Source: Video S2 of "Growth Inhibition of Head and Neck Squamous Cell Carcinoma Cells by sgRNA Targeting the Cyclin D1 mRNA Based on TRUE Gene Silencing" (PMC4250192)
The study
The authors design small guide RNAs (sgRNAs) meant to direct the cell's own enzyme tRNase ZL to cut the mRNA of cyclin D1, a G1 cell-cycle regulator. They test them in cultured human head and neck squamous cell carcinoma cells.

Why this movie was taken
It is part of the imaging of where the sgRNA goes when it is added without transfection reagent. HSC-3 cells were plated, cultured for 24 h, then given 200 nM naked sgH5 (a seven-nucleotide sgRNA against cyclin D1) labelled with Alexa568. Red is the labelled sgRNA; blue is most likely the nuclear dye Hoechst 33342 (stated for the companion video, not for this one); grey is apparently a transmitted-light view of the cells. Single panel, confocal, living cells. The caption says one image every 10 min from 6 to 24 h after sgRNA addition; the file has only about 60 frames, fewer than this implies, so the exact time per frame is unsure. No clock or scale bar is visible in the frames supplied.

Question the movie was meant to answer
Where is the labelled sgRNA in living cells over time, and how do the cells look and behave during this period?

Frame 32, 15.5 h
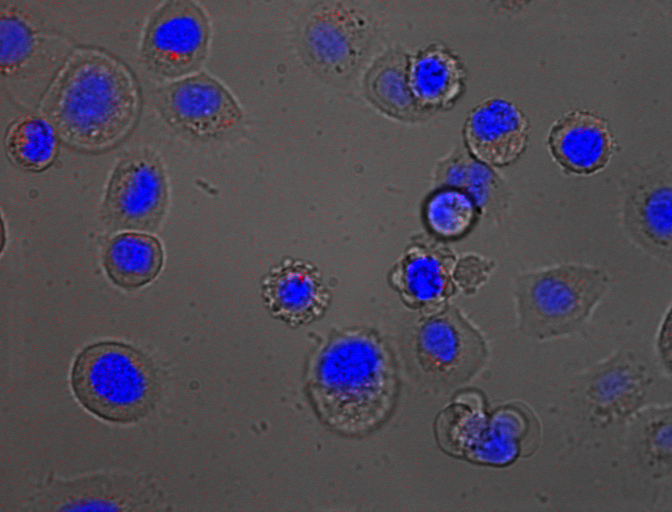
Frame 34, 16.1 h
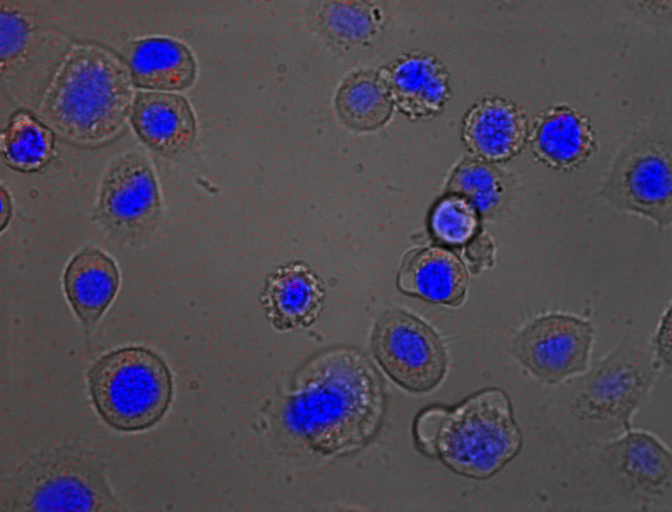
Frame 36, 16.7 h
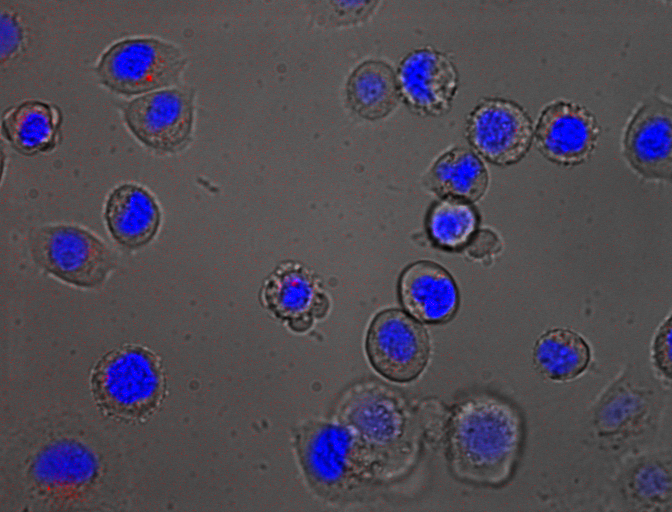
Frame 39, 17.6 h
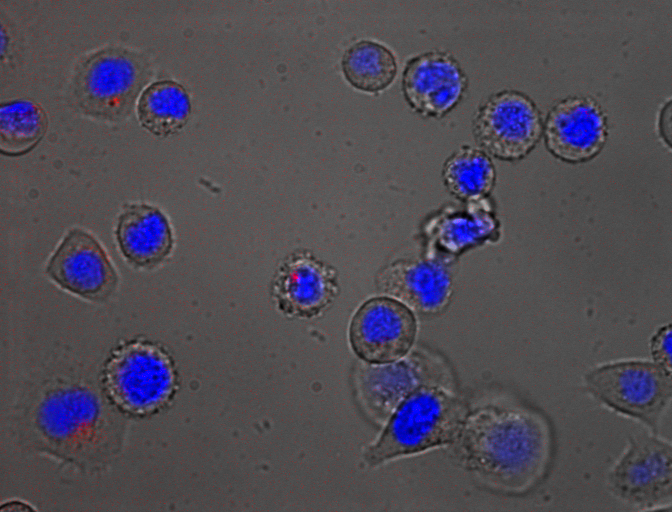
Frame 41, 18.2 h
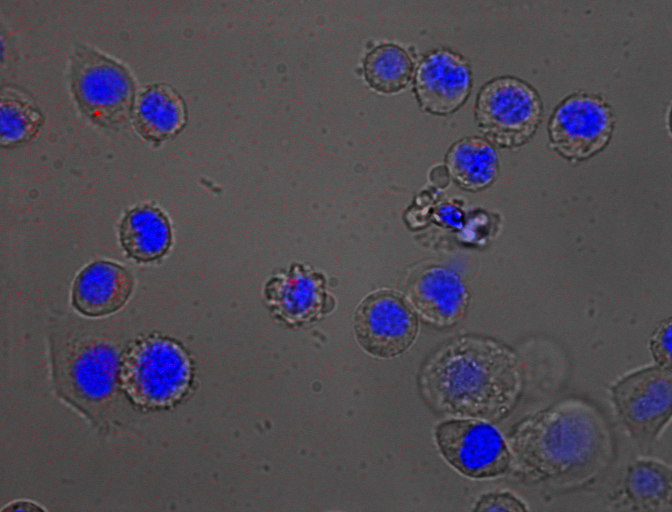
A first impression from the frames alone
The best example of reversible violent blebbing later swells and pales, so its recovery may have been an early step in death. Seen: the wide balloons of 15.5 h are mostly drawn in by 16.1-16.7 h. From about 17.3 h the same cell, by position, is broad with a blurred halo. By 18.2 h its DNA is faint, and it stays a swollen pale body to 24 h. My summary used this cell to show that blebbing reverses. Inference: the smooth outline at 16.7 h may be swelling that took up the blebs, or a real recovery followed by lysis. This also puts swelling earlier than the 19.7 h I gave for pale, ruptured-looking cells. The central cell that smooths by 16.7 h is a cleaner case of recovery.

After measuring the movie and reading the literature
Violent blebbing ended in bursting, not recovery
A cancer cell that ballooned violently and then looked smooth had not recovered but swelled and faded into a pale remnant, and all six widely blebbing cells followed in this movie ended that way, although two cells drew in their blebs briefly before blebbing again.

What could not be tested comes first. No cell here carries a permeability dye, an actin label or a caspase reporter, and there is no untreated time-lapse. Rupture, route and cause are therefore inference.

The first reader used one cell to show that violent blebbing reverses, then suspected it had died. The suspicion is right. The cell is flat at frames 29-30, rounds in one frame, throws out wide clear lobes at 32-33, merges them into a smooth outline, and stays a pale body to the end. I followed it without a gap.

A recovering cell should keep its DNA signal and respread. Here the nuclear core falls from the first bleb frame: 201, 141, 99, 79, 69, 44 at frames 31, 32, 34, 36, 38 and 60. The nuclear mask grows by about half by frame 37 while its summed signal halves. Rounding exaggerates the start; against the flat cell the loss to frame 37 is about a third. Intact cells stay bright and sharp, so drift or bleaching is not the whole cause. Two measures are weaker: the footprint exceeds the rounded state but not clearly the original flat one, and the automatic edge score barely changes up to frame 38.

The proposed cleaner recovery fails too. The central cell is compact and sharp at frame 36, then its edge gradient drops from 18.5 to 12.4 and later 8.2, while a touching neighbour stays sharp.

I then looked for real recovery. Six widely blebbing cells could be followed to an outcome; six of six ended pale and none respread. But two cells speak against a simple rule. The upper-left cell drew in its blebs with bright DNA for two frames, blebbed again, smoothed again, and paled by frame 40. A top cell with smaller blebs smoothed for one frame. Blebs can be withdrawn briefly; a smooth stage just before loss is clear in only three of six. Finely blebbing cells on the left are still bright at the end. Separately, one cell swells smoothly by frame 21, about 12 h, so swelling begins well before 19.7 h.

The likeliest route is apoptosis passing into secondary necrosis, as filmed in macrophages; gasdermin E swelling death is known in head and neck and oral cancer lines. Dye or light toxicity remains open. The paper reports apoptosis in a subset of cells; I found no description of the lytic ending. This is a useful correction of a reading, not a new phenomenon.

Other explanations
1. Real recovery followed by separate collapse. For: transient bleb withdrawal does occur in the upper-left and top cells, and the central cell is compact and sharp at f36. Against, in the named cell: DNA core already 79 from 201 at f36, no plateau, no respreading. About 5% for the named cell; about 40% that the central cell briefly and truly drew its blebs in before failing.
2. Identity swap. Neighbours touch it after f38, but gap-free following keeps them separate. About 1%.
3. Focus, bleaching or display scaling as the whole cause. The remnant is partly out of plane, so absolute DNA loss is overstated; intact cells in the same frames stay bright and sharp. Under 5%.
4. Primary oncosis or light/dye toxicity as trigger or route. For: one cell swells smoothly without wide blebs (radius 31.8 to 44.5 px, edge gradient 17.9 to 8.7, f15-f21); no untreated time-lapse. Against: other cells bleb for many frames or break up first. About 35%; would not alter the no-recovery conclusion.
5. Mitotic or migratory blebbing. No division or respreading, DNA fades. About 1%.

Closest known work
Nearest: PMC5216131 (opened): time-lapse of etoposide-treated macrophages in which blebbing progresses to swelling and ballooning, gasdermin E dependent. Same order of stages; differs in cell type and trigger, and mechanism was tested there. Left as new: only another instance in HSC-3 cells.
PMC8188724 (opened): gasdermin E-dependent swelling and rupture in head and neck lines HK1 and FaDu after triptolide; no blebbing sequence in passages read.
PMC8740138 (opened): gasdermin E cleavage in oral squamous carcinoma cells after erianin; no single-cell tracking in passages read.
PMC10657445 (opened): NINJ1 is activated by swelling and promotes membrane permeabilization in secondary necrosis.
PMC10329692 (opened): neuronal cells do recover from profound blebbing after ethanol is washed out; here nothing was washed out and recovery was only transient.
PMC11468280, PMC5962532 (search hits, a check, not opened): Hoechst-type dye toxicity, relevant to rival 4.

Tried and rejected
Automatic nuclear tracking to f60: slipped, replaced by hand centres at key frames. Automatic radial edge score for the named cell: nearly flat to f38; reported as evidence against an early edge loss. Bright-neighbour control at f36 and f38: wrong nucleus, discarded. Radial score for the red-dot cell: centre off by f47, only pictures used. Smoothly swelling cell at f26: ring fit poor (0.2 of rays agree), not used. Global bleaching: total blue falls from 4.5e6 (f31) to 2.74e6 (f60), while intact nuclei stay bright. Claim that smoothing always marks imminent rupture: dropped after checks. Red signal in the named cell: too weak to interpret. The six-cell count is by eye, not blinded, and not an exhaustive census; cells leaving the field are not counted.

